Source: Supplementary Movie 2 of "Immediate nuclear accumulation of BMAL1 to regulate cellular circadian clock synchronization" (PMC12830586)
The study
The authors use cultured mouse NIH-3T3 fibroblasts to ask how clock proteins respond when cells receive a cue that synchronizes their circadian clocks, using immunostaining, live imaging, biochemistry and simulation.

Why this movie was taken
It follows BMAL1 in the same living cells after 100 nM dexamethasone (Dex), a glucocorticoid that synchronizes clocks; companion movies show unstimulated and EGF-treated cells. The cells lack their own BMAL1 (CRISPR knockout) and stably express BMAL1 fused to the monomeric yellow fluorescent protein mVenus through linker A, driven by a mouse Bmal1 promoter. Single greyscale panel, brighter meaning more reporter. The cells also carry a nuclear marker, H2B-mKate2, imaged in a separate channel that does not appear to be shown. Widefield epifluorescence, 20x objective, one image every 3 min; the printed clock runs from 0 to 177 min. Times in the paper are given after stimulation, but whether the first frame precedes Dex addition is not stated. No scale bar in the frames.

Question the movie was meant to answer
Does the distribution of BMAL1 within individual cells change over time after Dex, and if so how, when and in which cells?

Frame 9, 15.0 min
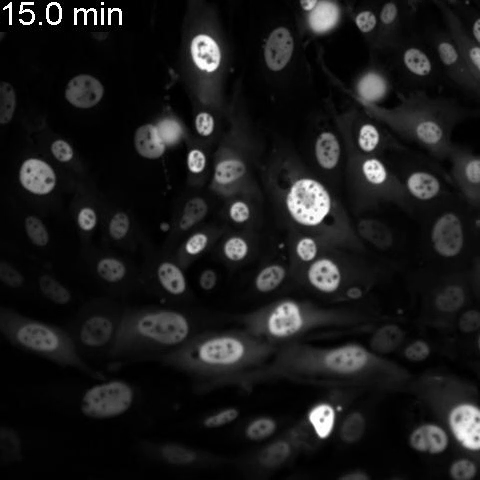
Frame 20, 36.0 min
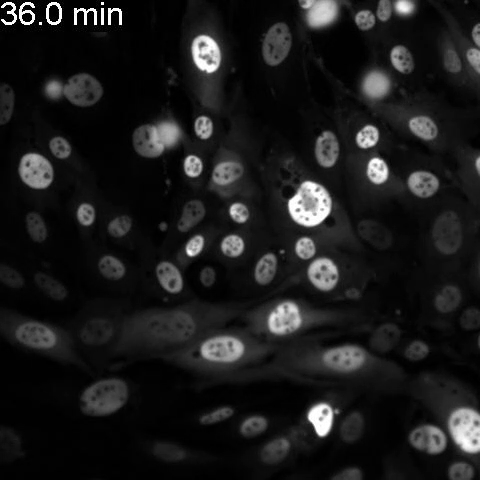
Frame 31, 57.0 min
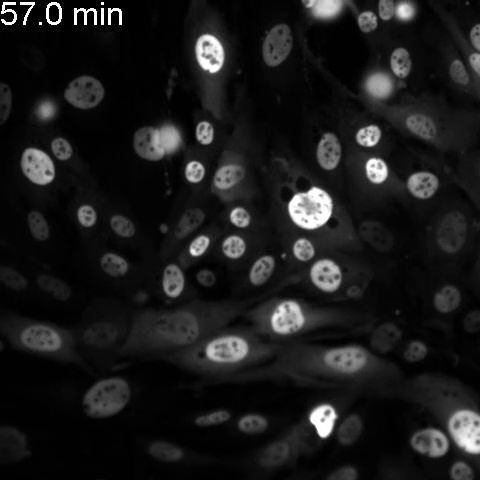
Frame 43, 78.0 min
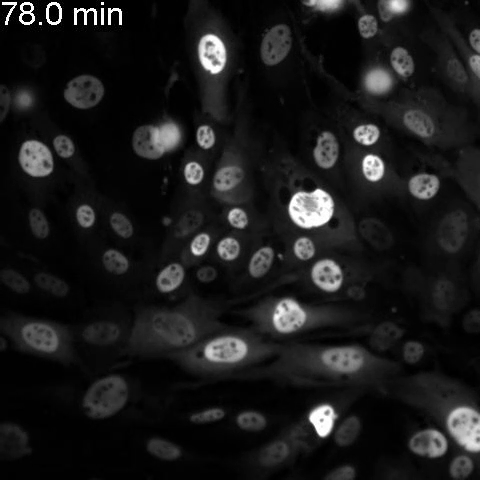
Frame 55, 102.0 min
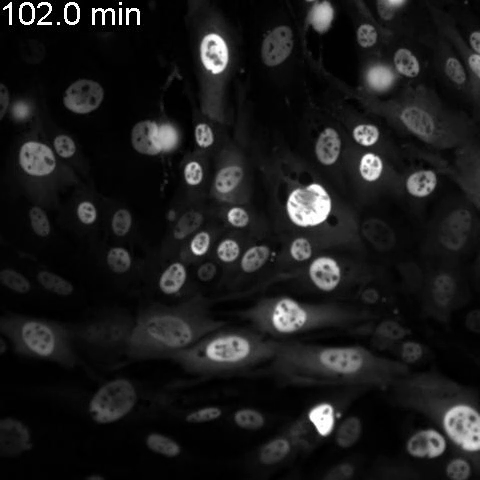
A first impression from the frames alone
BMAL1 emerges from one pole of the nucleus, suggesting a local envelope opening. Seen: at 54 min cytoplasmic signal appears first at one pole, while the nearest part of the nucleus dims, then spreads by 57 min. The lobed cell also fills first on one side. Inference: CRM1 export through pores all around the nucleus should not produce a one-sided plume, so transient rupture and repair is likely in these cells. If so, some apparent clock-protein shuttling is mechanical leakage. Thicker cytoplasm on one side is the main alternative.

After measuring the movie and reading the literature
Clock protein leaks suddenly from some cell nuclei
In a few fibroblasts the clock protein BMAL1 abruptly spills from the nucleus, sometimes clearly from one side, which is what a brief tear in the nuclear envelope would look like; one cell the paper marks as responding to hormone had spilled about 42 minutes before the frame matching the paper's time zero.

Untested first: nothing in these movies marks the envelope, and no leak reporter or export inhibitor is present. What is seen is sudden redistribution of BMAL1; a torn envelope is inferred.

In the upper-right cell nothing is abnormal at 51 min. At 54 min a plume stands at the lower-right pole and nuclear signal falls 141, 105, 82. The adjacent south sector goes 14, 22, 18, 14 as signal spreads, and the near part of the nucleus dims first. In the lobed cell, from 15 min, cytoplasm at the lobed end reaches its plateau at once while the far end is at a fifth of its own. A thicker patch would be brighter throughout but would not overshoot or run ahead, so in these two cells the first reader's main alternative fails.

Ten sudden drops were picked across three movies; 8 passed a joint test of nuclear loss and cytoplasmic gain (5 Dex, 1 unstimulated, 2 EGF) and 0 of 319 control windows did. Dex is therefore not required. One-sidedness is less general: overshoot is clear in 3 of 10, marginal in 2 and absent in 5, and two events look all-round. Recovery was followed clearly in two cells, and the lobed one returned only partly, from 47 to 80 against 97 before.

Rupture with re-import is the best explanation. The signature resembles published ruptures in lamin-deficient and cancer cells, though those authors had not seen ruptures in normal fibroblasts. A regulated exodus like that of YAP is the serious rival, especially for all-round events.

The paper reports nuclear accumulation and, in what I read, does not discuss leakage. Nuclear positions fit its Fig. 3b Dex panels to movie clock 57, 87, 117 and 177 min, and the stage shifts at 57 min. The lower-arrow cell, shown as an example of accumulation, is the lobed cell, which lost its nuclear signal 42 min before that time zero. The figure starts from its emptied state. Yet most of its return came late, after about 110 min on the movie clock, so a Dex contribution cannot be excluded. The second arrowed nucleus dims near time zero by eye only. EGF timing did not fit the same offset.

This covers one arrowed cell with measurements. It says nothing measured about the population plots, immunostaining or blots. Tracing the authors' H2B and BMAL1 channels before stimulation would show how many scored cells had leaked; an NLS reporter or cGAS sensor would test the mechanism.

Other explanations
Regulated fast export, like YAP localization-resets (exodus and re-entry over 0.5-2 h), about 0.12: fits the time course, the unstimulated case and the all-round events; does not readily explain a polar overshooting plume. Locally clustered export is not excluded. No export inhibitor was used in these movies, so this is untested.
Thickness or cell shape alone, about 0.05: contradicted in UR and the lobed cell by overshoot or unequal fractions of plateau; not excluded as the cause of asymmetry in the other events, some of which lie beside bright neighbours.
Focus, stage or bleaching, about 0.03: would not lower one nucleus and raise its own cytoplasm; the 57-min shift comes after the UR onset.
Mitosis or death, <0.02: outline and nucleoli persist.

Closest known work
Nearest: PMC4962089 (opened in part): spontaneous ruptures in Lmna-null MEFs and HT-1080 with H2B plus NLS reporter; same sudden loss and slow return. Differs: lamin-deficient or cancer cells, passive cargo; authors had not seen ruptures in normal fibroblasts.
PMC8657813 (opened in part): ruptures scored as abrupt drops of mCherry-NLS in HT1080; no clock protein.
PMC12302533 (opened in part): rupture on nanopillars alters nuclear YAP/TAZ in U2OS; induced, other protein.
PMC7486942 (opened in part): regulated YAP localization-resets; the rival.
PMC4150126 (abstract only): MAN1 regulates Bmal1 transcription; no rupture.
What is left as new: the likely leak of a clock protein in BMAL1-knockout NIH-3T3 cells, and its presence in a cell offered as an example of hormone response. Two searches found no such report; that is a limited search.

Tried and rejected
Static thickness: rejected for UR and the lobed cell only. Dex as a requirement: rejected, 1 event in the unstimulated movie; whether Dex changes the rate is untested, as tracks were fragments and cells at risk were not counted. Several automatic hits were tracking errors, focus drift or the EGF brightness dip. First figure-to-movie fit failed from a wrong starting offset, redone; the first EGF fit failed, redone in a check. EGF lobed-nucleus lookup from tracks gave no values; its trace comes from template tracking. A file search returned nothing.

